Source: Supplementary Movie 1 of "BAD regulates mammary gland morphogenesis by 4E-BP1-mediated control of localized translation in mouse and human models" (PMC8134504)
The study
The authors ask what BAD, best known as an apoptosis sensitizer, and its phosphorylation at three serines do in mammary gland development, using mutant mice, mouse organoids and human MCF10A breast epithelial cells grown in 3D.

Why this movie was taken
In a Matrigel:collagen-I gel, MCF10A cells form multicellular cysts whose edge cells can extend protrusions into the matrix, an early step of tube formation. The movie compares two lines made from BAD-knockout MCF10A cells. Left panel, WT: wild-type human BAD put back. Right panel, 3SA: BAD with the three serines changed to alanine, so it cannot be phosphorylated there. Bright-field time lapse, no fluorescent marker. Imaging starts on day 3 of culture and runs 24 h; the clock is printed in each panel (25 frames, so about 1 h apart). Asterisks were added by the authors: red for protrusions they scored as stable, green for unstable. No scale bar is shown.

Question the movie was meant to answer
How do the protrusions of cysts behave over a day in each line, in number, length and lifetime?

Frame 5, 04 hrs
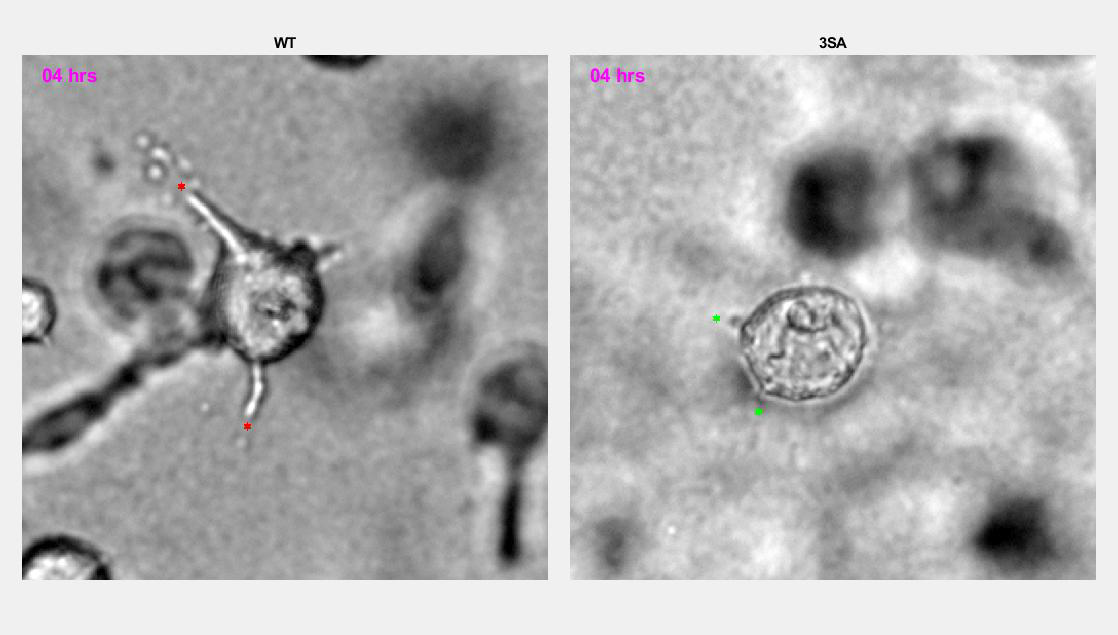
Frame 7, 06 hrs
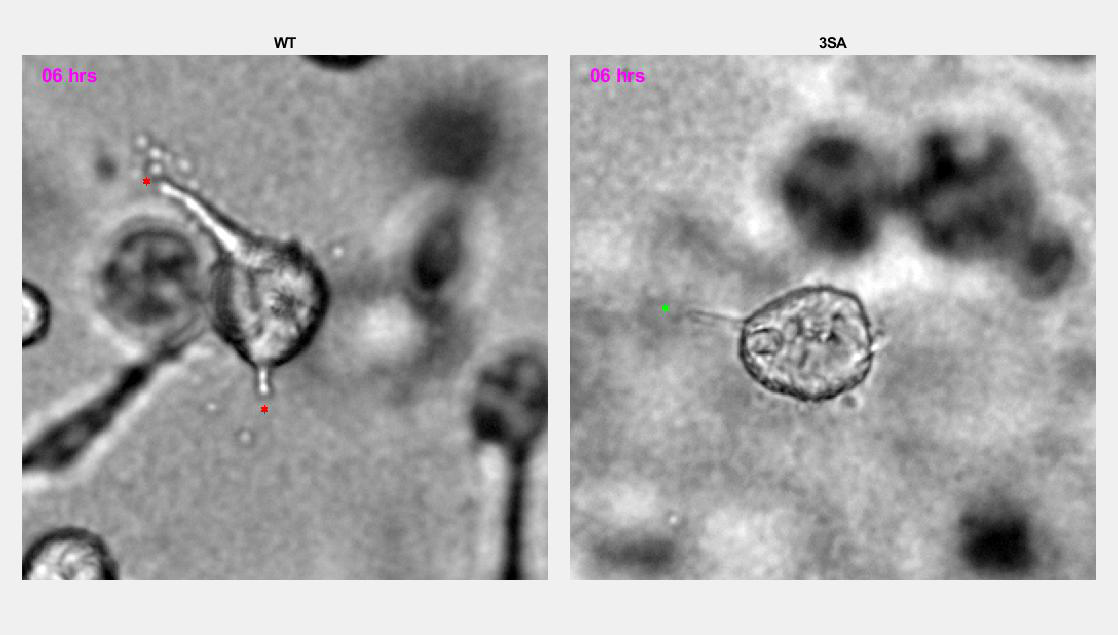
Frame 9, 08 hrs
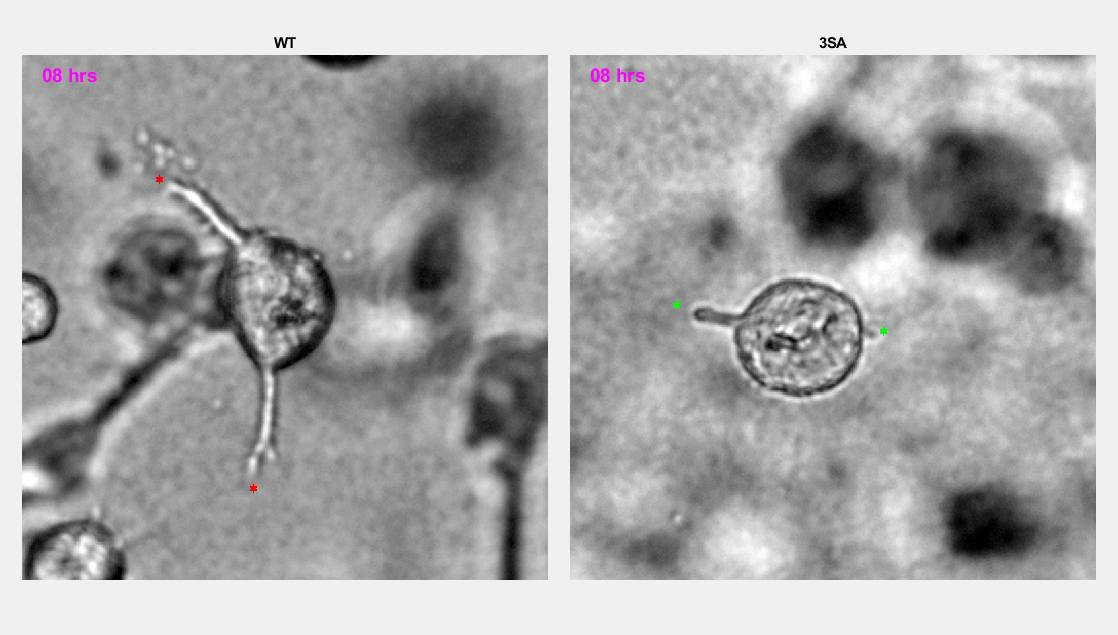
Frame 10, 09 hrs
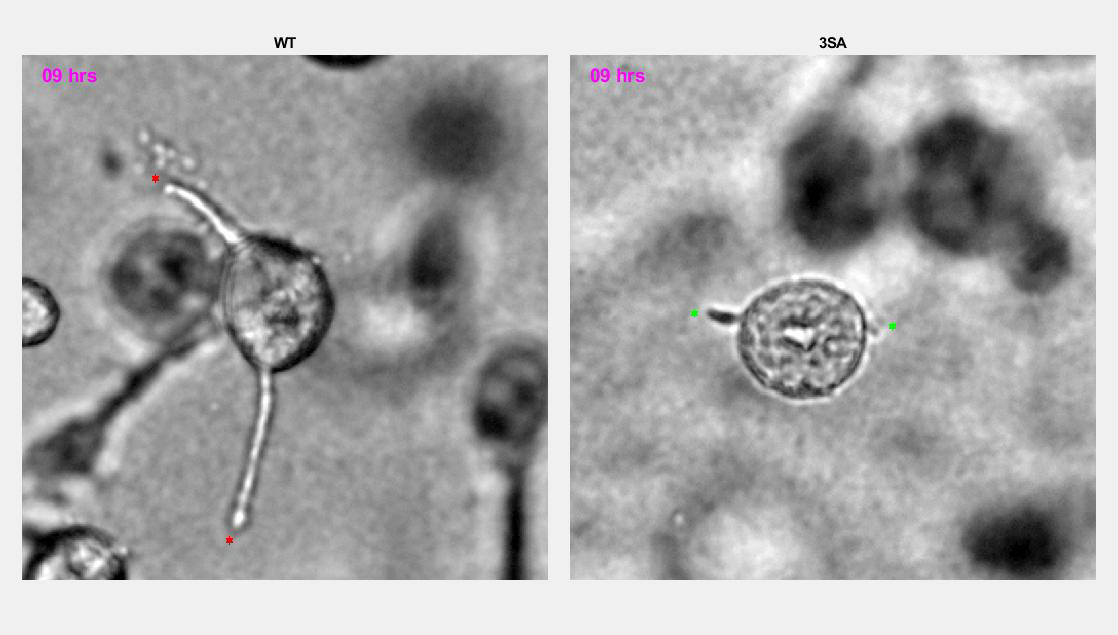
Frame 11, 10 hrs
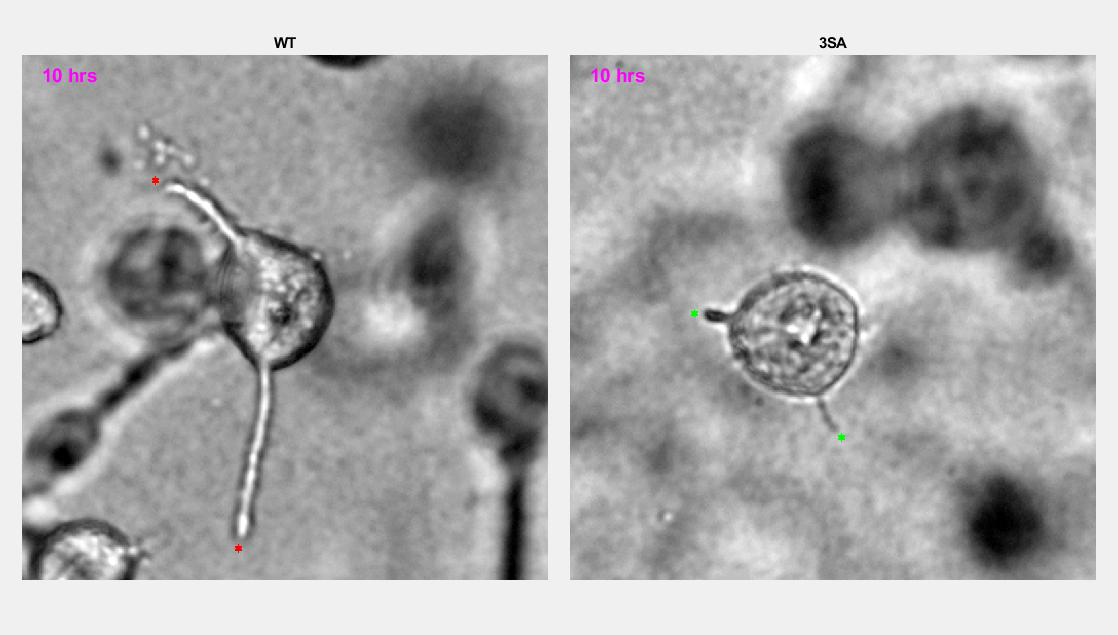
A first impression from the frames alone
Both lines show a stub that waits for hours and then bursts into a long shaft. Seen: the WT lower shaft shrinks to a stub by 6 h, barely grows by 7 h, then reaches almost a cyst diameter by 8 h. The 3SA side stub stays short at 15-20 h, then reaches about a third of a diameter by 21 h. Only the WT burst is followed by lasting length; the 3SA shaft is gone by 24 h. Inference: a retracted stub may be a primed state retaining adhesion or polarity machinery, and the re-extension switch may work without the three BAD serines while length holding does not.

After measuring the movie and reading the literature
One pulled-back protrusion regrew; one arose beside
In one wild-type breast-cell cyst a long protrusion pulled back to a short stump, regrew from the same base within two hours and stayed, but in the one mutant cyst the late protrusion most likely arose beside the old stump, so a stump that waits and bursts was seen at 1 of the 2 sites claimed, and there without a long wait.

The test that decides the claim, stub against matched bare edge, could not be run on hourly, single-plane, unmarked movies. What follows is narrower.

Edge cells of MCF10A cysts push thin shafts into the gel and pull them back. The first reader saw, in both lines, a stub that waits and then bursts. Regrowth from the stub itself is seen at 1 of 2 sites.

In the WT cyst the lower shaft reached 116 px at 2 h, shrank to about 20 px at 6-7 h, then grew to 102 and 153 px in two hours and held near 150 px. Shaft contrast is steady from 3 to 9 h, so this is not a tilt into focus. The stub lasted two frames, after hours of shrinking rather than waiting. Regrowth (82, 51 px/h) was 1.6 times the first growth (52, 46) in one interval; one shaft cannot show a special burst.

In the 3SA cyst a stub persisted to 18 h and a shaft of about 0.3 diameter stood there at 21-23 h, gone by 24 h. Two buds lie side by side at 19-20 h; the shaft joins the cyst above a bead lying where the old stub was. A polar kymograph could not tell the two bases apart. That the shaft came from the neighbour is the likelier reading, inferred across hourly gaps.

A weaker question is whether directions are re-used. Using the authors' asterisks in three movies, 23 of 50 new protrusions fell within 20 degrees of an earlier direction, 15.5 expected; 9 of 12 cysts were above chance (p 0.006). Against it: the test is post hoc, pools drug and shRNA panels, and untreated plus control panels alone gave p 0.14. Untreated 3SA cysts gave 10 of 23 with 9.2 expected, that is, no excess. The WT regrowth is not in this count. Neighbours blocking directions, cyst polarity, gel fibres or missed asterisks could each produce the excess.

The paper already reports equal formation and poorer holding in 3SA. Fig. 4a shows the WT shaft at 0, 6 and 12 h, leaving out the 2 h peak; Fig. 7b shows a stub growing and a 3SA site going and returning. Cycling protrusions in MCF10A acini are known (PMC8394122), and collagen alignment guides direction (PMC3972096).

So: an ordinary retract-and-regrow event in one WT cyst and a probable neighbour in one 3SA cyst. A primed stub and a BAD-independent restart switch are untested. What remains is a caution: one protrusion scored as stable lost about 83% of its length and recovered.

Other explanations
(a) Primed stub with retained adhesions or polarity (0.1). For: 1 WT shaft regrew from its base. Against: 3SA shaft arose beside the stub; sites returned after the edge looked bare. No marker at stubs; untested.
(b) Gel track, fibre alignment, a single active edge cell or stable cyst polarity giving a direction bias (0.3, compatible with the best explanation). For: bead in gel, pooled excess. Against: the WT 8-9 h shaft runs about 10-15 px, by eye, from the bead, so it does not retrace the path exactly. Not separable here.
(c) Tilted shaft entering focus: 0.03 for WT; up to 0.15 in 3SA, where shaft contrast turns dark at 8-10 h and the background defocuses.
(d) A restart switch independent of BAD phosphorylation, separate from holding (0.07). Rests on one cyst per line, and the 3SA case is not the same stub.
(e) Direction excess due to missed asterisks or directions blocked by neighbours (0.35). Needing two blank frames left 21 of 44 against 13.2; blocked directions and cyst polarity were not controlled.

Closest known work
Nearest opened: PMC8394122 (passages): MCF10A acini protrusions show a fast retraction cycle and need matrix adhesion sites for stabilisation; same cell type and cycling; differs in stiff substrate, time scale and no BAD. Source PMC8134504 (passages and figures): same cysts, equal formation, reduced holding in 3SA. PMC3972096 (passages): collagen alignment guides breast epithelial elongation; could explain direction bias. PMC12714399 (word search only, no match). Abstracts only: PMC4167701 (filopodial adhesions mature through lamellipodial cycles), PMC8786978 (invadopodia protrusion-retraction model), PMC6890775 (neurite retraction and light-induced regrowth). Left as new: one WT shaft marked stable that retracted by about 83% and recovered, and an unproven pooled direction excess. My searches returned no same-site test in mammary cysts, but they match titles and abstracts only.

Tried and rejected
Drift registration was unreliable in 3SA, so lengths were taken from the cyst edge. The 3SA polar kymograph shows two bouts near 160-175 degrees, which alone would favour one site; zooms separated the bases. Scripts stopped with errors in checks (plot only in 22; data kept). Birth-level test (all panels p 0.0045 at 20 degrees, untreated and control p 0.14) treats births as independent; replaced by the cyst-level test. Rejected: long wait in WT; focus as cause of WT regrowth. Not run: stub against bare edge; cyst-level test on untreated panels alone; blinded rescoring; control for blocked directions.

